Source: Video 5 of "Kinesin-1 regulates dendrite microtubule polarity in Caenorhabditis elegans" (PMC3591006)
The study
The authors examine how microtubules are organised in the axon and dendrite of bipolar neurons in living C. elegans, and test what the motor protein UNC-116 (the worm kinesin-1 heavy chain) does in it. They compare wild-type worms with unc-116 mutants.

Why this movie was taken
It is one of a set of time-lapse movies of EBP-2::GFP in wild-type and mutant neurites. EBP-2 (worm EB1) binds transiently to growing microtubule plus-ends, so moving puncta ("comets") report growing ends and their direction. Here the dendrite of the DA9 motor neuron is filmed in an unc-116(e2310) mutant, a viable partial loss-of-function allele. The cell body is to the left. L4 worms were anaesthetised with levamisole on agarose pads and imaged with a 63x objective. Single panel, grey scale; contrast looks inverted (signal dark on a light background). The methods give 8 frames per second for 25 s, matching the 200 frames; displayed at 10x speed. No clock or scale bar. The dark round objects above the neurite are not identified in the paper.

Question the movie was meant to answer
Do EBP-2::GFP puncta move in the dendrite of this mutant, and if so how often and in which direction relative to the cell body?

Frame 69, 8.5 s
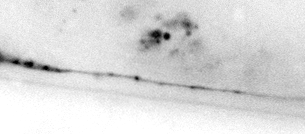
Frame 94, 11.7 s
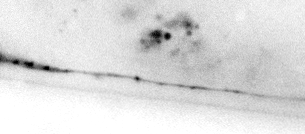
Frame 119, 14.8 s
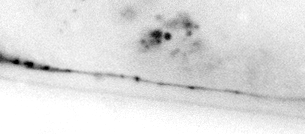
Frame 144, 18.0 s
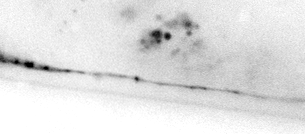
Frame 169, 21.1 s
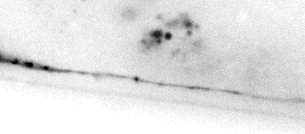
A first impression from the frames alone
Outward-growing ends repeatedly stop and reappear just before the prominent punctum, and none is seen to cross it. Seen: an EBP-2 comet advances along the shaft from about 6.2 s, then spreads and fades near 10.5 s. Spots reappear close by at about 14.3 s and 17.3 s and fade again by about 16.2 s and 21 s. Another spot merges toward the punctum in the first 1.5 s. The distal punctum behaves differently: there an arrival is followed by an exit. Inference: the prominent punctum may mark a local catastrophe/rescue zone, a packed cargo or organelle, or the far end of a microtubule segment. Repeated stops at one place suggest local control of dynamics and not random pausing. If few ends pass, the outer dendrite would need its own source of microtubules. The number of events is small and the signal is weak.

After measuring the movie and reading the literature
Few growing microtubule ends near one bright spot
In one worm dendrite with weakened kinesin-1, none of three growing microtubule ends seen on the cell-body side of a bright fixed spot was seen to pass it in 25 seconds, but so few ends were filmed that chance alone would often give the same picture.

The claim of a stop zone needs more animals and markers of the punctum, lattice and minus ends; none is available, and the tests that could be run came out against it.

EBP-2 marks microtubule ends only while they grow, so a vanishing comet means that growth paused, ended or dimmed below detection. The first reader saw outward comets repeatedly stop just before a bright fixed punctum in a DA9 dendrite of an unc-116(e2310) worm, and proposed local control of growth.

Part of this is there. In the punctum-registered kymograph, 0 of 3 outward comets on the cell-body side cross the punctum. The absence is tested: synthetic comets at less than half real brightness are recovered beyond it, early and late in the film, while the real data show nothing comparable. Very dim crossings, or a dim inward event near x 160, are not excluded.

The pattern is weaker than described. The comet that 'fades at 10.5 s' probably continues, slow and dim, and brightens again at 14 s. It is last seen about 14 px short of the punctum and the second comet about 10 px short, roughly 3.4 and 2.5 um at an inferred 0.25 um per pixel. Only the first spot comes close, and it merges around a twitch of the worm. The comet-free stretch runs about 36 px beyond the punctum, so it is not centred on it.

Chance explains most of it. Random placement of the ten tracks leaves the punctum uncrossed 70% of the time. Three ends within 11 px give P = 0.03 in the window picked after looking, but such a cluster appears somewhere along the shaft 71% of the time. Against my reading, one comet slows before the zone, and at the paper's mean frequency an empty 10-um stretch has about a 7% chance if chosen in advance; the whole-shaft gap test gives 13%.

In wild-type PHC (Video 3) 0 of 13 tracks cross either of two puncta, expected by chance with P = 0.64. This gives no support for a mutant-specific block. Figure 2A-B shows uncrossed puncta in both genotypes, uncommented; Figure 6 plots frequency, not position.

The punctum is unidentified. A mitochondrion is unlikely, since the marker is absent from DA9 processes in this mutant. The nearest opened work finds EBP-2 movements beginning at fixed PTRN-1 puncta: starts, not stops.

Seen: three tracks that end near the punctum in one dendrite. Untested: cause and mechanism. Sparse sampling is the best explanation, at about 78%.

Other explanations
1. Local pause or catastrophe zone at about 119-127 px, proximal to the punctum and not set by it (about 10%). For: A slows there; B starts and ends there. Against: 2 tracks, 1 animal, cluster expected somewhere by chance (P = 0.71).
2. Punctum is a real barrier, such as packed cargo or a varicosity (about 6%). For: C reaches it and nothing bright emerges; in Figure 2B outward comets end near a bright fixed punctum with none visible beyond. Against: 2 of 3 comets never reach it; non-crossing is expected by chance; C ends around the twitch. A mitochondrion is unlikely: the paper reports TOM-20 absent from both processes in unc-116(e2310).
3. Boundary between microtubule segments, with growth restarting at about 173-177 px (about 4%). For: D and E are first seen close together; the 10-um gap. Against: D was already moving at frame 1; gap P = 0.13; no lattice or minus-end marker.
4. Comets cross but are too dim to see (about 2%). For: dim (0.15) injections after frame 43 are lost in background. Against: injections at less than half real brightness are recovered.

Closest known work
Nearest opened: PMC3932522, immobile PTRN-1 puncta in C. elegans neurites colocalise with the beginning of EBP-2 movements; same idea of fixed sites shaping growth, but about starts in PVD, not stops in DA9. What would be left as new is only a stop zone, which is not established here.
PMC3591006 (source, opened): same movie and direction result; no end-position analysis found.
PMC7375809 (opened): endosomal organising centre as comet source in growing PVD dendrites; polarity reversed in unc-116(e2310).
PMC9714909 (opened): PTRN-1 and NOCA-2 in PVD polarity; no fixed stopping punctum in passages read.
PMC9550224 (abstract opening only): catastrophe rates depend on orientation in the distal fly axon. PMC5940173 (abstract opening only): steering at fly dendrite branch points.
Nine keyword searches of titles and abstracts found no paper on comet stops at a fixed punctum in DA9.

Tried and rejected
First punctum tracking locked on the wrong spot, redone. First Video 3 trace followed the wrong structure, redone. The inward-movement filter in a check returned no value and was repaired in a check. Video 2 not scored because its spot is wide and changes shape. Greedy track-following lagged behind fast comets, so positions are hand-read from the kymograph. Endpoint clustering at P = 0.03 rejected as evidence after the anywhere test gave 0.71. Claim that the 'distal punctum' passes comets: E reaches about 194 px at frame 128 and F is first seen at about 200 px at frame 130; passage and handover cannot be told apart. Tests needed but impossible here: more animals, longer films, markers of the punctum and of minus ends.

